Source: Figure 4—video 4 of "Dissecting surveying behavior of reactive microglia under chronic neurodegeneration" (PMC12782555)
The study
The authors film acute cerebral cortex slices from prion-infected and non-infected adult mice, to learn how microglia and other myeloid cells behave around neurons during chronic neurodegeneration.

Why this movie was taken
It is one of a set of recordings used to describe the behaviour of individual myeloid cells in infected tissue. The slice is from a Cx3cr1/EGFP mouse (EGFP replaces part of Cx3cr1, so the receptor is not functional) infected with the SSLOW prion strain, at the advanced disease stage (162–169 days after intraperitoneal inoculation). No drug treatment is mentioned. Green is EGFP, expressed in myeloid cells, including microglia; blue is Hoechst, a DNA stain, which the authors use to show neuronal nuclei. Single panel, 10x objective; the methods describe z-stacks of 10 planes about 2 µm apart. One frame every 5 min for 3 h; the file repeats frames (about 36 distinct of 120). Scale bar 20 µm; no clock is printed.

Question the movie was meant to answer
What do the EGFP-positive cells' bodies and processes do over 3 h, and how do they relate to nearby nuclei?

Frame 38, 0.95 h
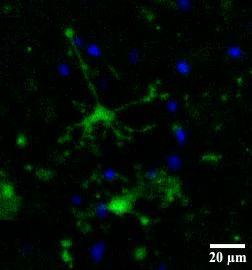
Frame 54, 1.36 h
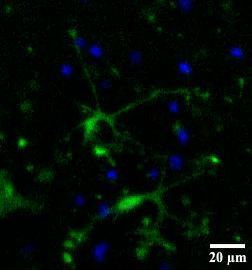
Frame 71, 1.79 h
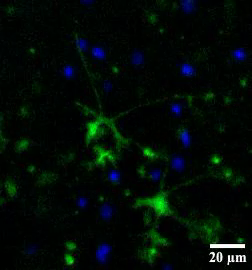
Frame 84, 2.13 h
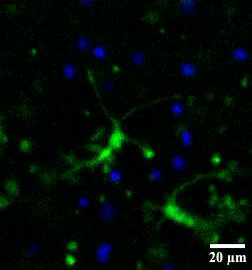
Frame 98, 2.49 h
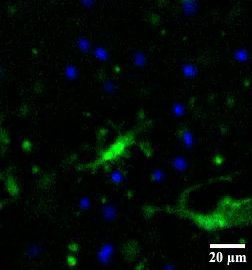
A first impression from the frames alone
The soma reverses out of one arm, passes over the branch point and travels down another arm to a pre-placed bright ending. Frames: bright cytoplasm sits in one limb of the arch from 1.28 to 1.95 h. At 2.05 h it lies in the opposite limb, and by 2.31 h it has joined the bright body that had been apart since 1.28 h. The route follows an existing curved process instead of a straight line. Inference: the soma is moved along a ready-made process in a nucleokinesis-like way, with the swollen ending acting as a destination. The nucleus is not visible, so the bright mass may be cytoplasm alone.

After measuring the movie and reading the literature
Microglial body backs out around its own loop
In a prion-infected mouse brain slice, the bright body of one microglia-like cell sat for about half an hour in one side of a loop it had built, then slid back over the top and down the other side to join a bright swelling at the loop's far end.

The mechanism proposed by the first reader, nucleokinesis toward a waiting ending, is untested here. Hoechst does not separate a nucleus in the moving mass from green bleed-through, and there is no motor label or inhibitor. What follows is one event in one cell.

Microglia in prion-infected cortex reach out with arms and then draw the cell body into one of them. The authors say this of this very recording. The upper cell gives an unusually clear example.

Its brightest part lies at the top of an arch at 60-65 min, slides into the left limb and stays there from about 80 to 110 min. It then crosses the top, lies in the right limb at 115-125 min, and merges with a bright body below the arch at 130 min: at least 29 um in 20 min. Left limb and apex empty behind it in order, so this is movement, not fixed spots brightening and dimming. The burst, about 1.4 um/min, exceeds the 3 h mean speeds in Figure 3, as a burst within a long average would.

The bright body was not simply apart. A bead lies near its place at the tip of the right arm at 65 min, and it is faintly joined to both limbs at 85-100 min, closing a ring. Its left link was stronger in 27 of 27 measurement settings through 100 min, and its right link in 27 of 27 from 105 min, before the mass crossed. At 105 min the margin is small. I infer that the bulk went through the arm that stayed connected, but one event at 5 min sampling cannot give cause.

The lower cell also went out, parked and reversed, at 100-105 min. So reversal is 2 of 2 cells here, in one slice, and their similar timing leaves a shared disturbance possible. The loop itself is 1 of 1.

The ring encloses a dark oval the size of a cell, but no clear nucleus is inside, so wrapping of a neuron is only possible. In a companion movie a soma does jump along a curved rim around a nucleus. Process-led movement appears by eye in 4 of 4 infected movies and the full loop reversal in 0 of 4; none was seen in sampled healthy frames.

Dendritic cells in forked channels and centrosomes in zebrafish microglia show the same choice of one arm. What is left as new is one reversal around a loop. A nuclear reporter at one-minute intervals would test it.

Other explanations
(1) Nucleokinesis to a pre-placed ending that acts as a destination: about 15%. For: the body is there 60 min before merger and the mass stops there. Against: 0 of 1 events shows a nucleus or motor; the body was joined to both limbs, so it does not specify the route.
(2) Cytoplasm streams while the nucleus stays: about 10%. For: no nucleus seen, total green not conserved. Against: ovoid shape, complete emptying of left limb and apex.
(3) Focus change or brightening in fixed places: <5% for the run. Against: ordered intermediate positions. It may still explain the sudden appearance of the body and the rise in total green.
(4) The body belongs to another cell: about 10%. Against: bead at the right arm's tip one image earlier, later links to both limbs, merger with no cell leaving.
(5) Drift or repeated frames: <2%.
(6) A slice-wide disturbance: about 10%. For: the lower cell reverses at 100-105 min, close to the upper at 110-115. Against: nuclei stay put after correction. Two cells cannot decide this.

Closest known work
Nearest: PMC12782555 (source; passages and Figures 3-5 opened): same soma translocation along processes while others retract, stated for this movie. Left as new: one case of reversal round a loop, with the link flip before it.
PMC7265309 (passages opened): dendritic cells enter both arms of a Y-channel, retract the loser and go through the winner, with MTOC position linked. Differs: cultured cells, chemokine, visible organelle.
PMC9674339 (passages opened): zebrafish microglia select one branch at a time; the centrosome enters it during engulfment. Differs: centrosome, not soma.
PMC13365027 (opened by keyword, one passage returned): mobile aged microglia; no soma route found there.
PMC11601909 (abstract only): reactive microglia partially envelop viable neurons in prion disease.
Smolders et al. 2017: only as cited in the source; not opened.

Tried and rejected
No Hoechst nucleus found riding in the mass and no clear nucleus in the hole. First link measurement gave false zeros because the mask removed the starting point; redone and then repeated over 27 settings. The over-apex column of a check fails in the same way and is not used. Fixed-place brightening rejected by kymograph. Angle tracking found the visible slide in fig5-video3, a positive control. The lower-cell track is a brightest-point track, which can jump within a cell; only its large moves are used. Searches gave no direct match.

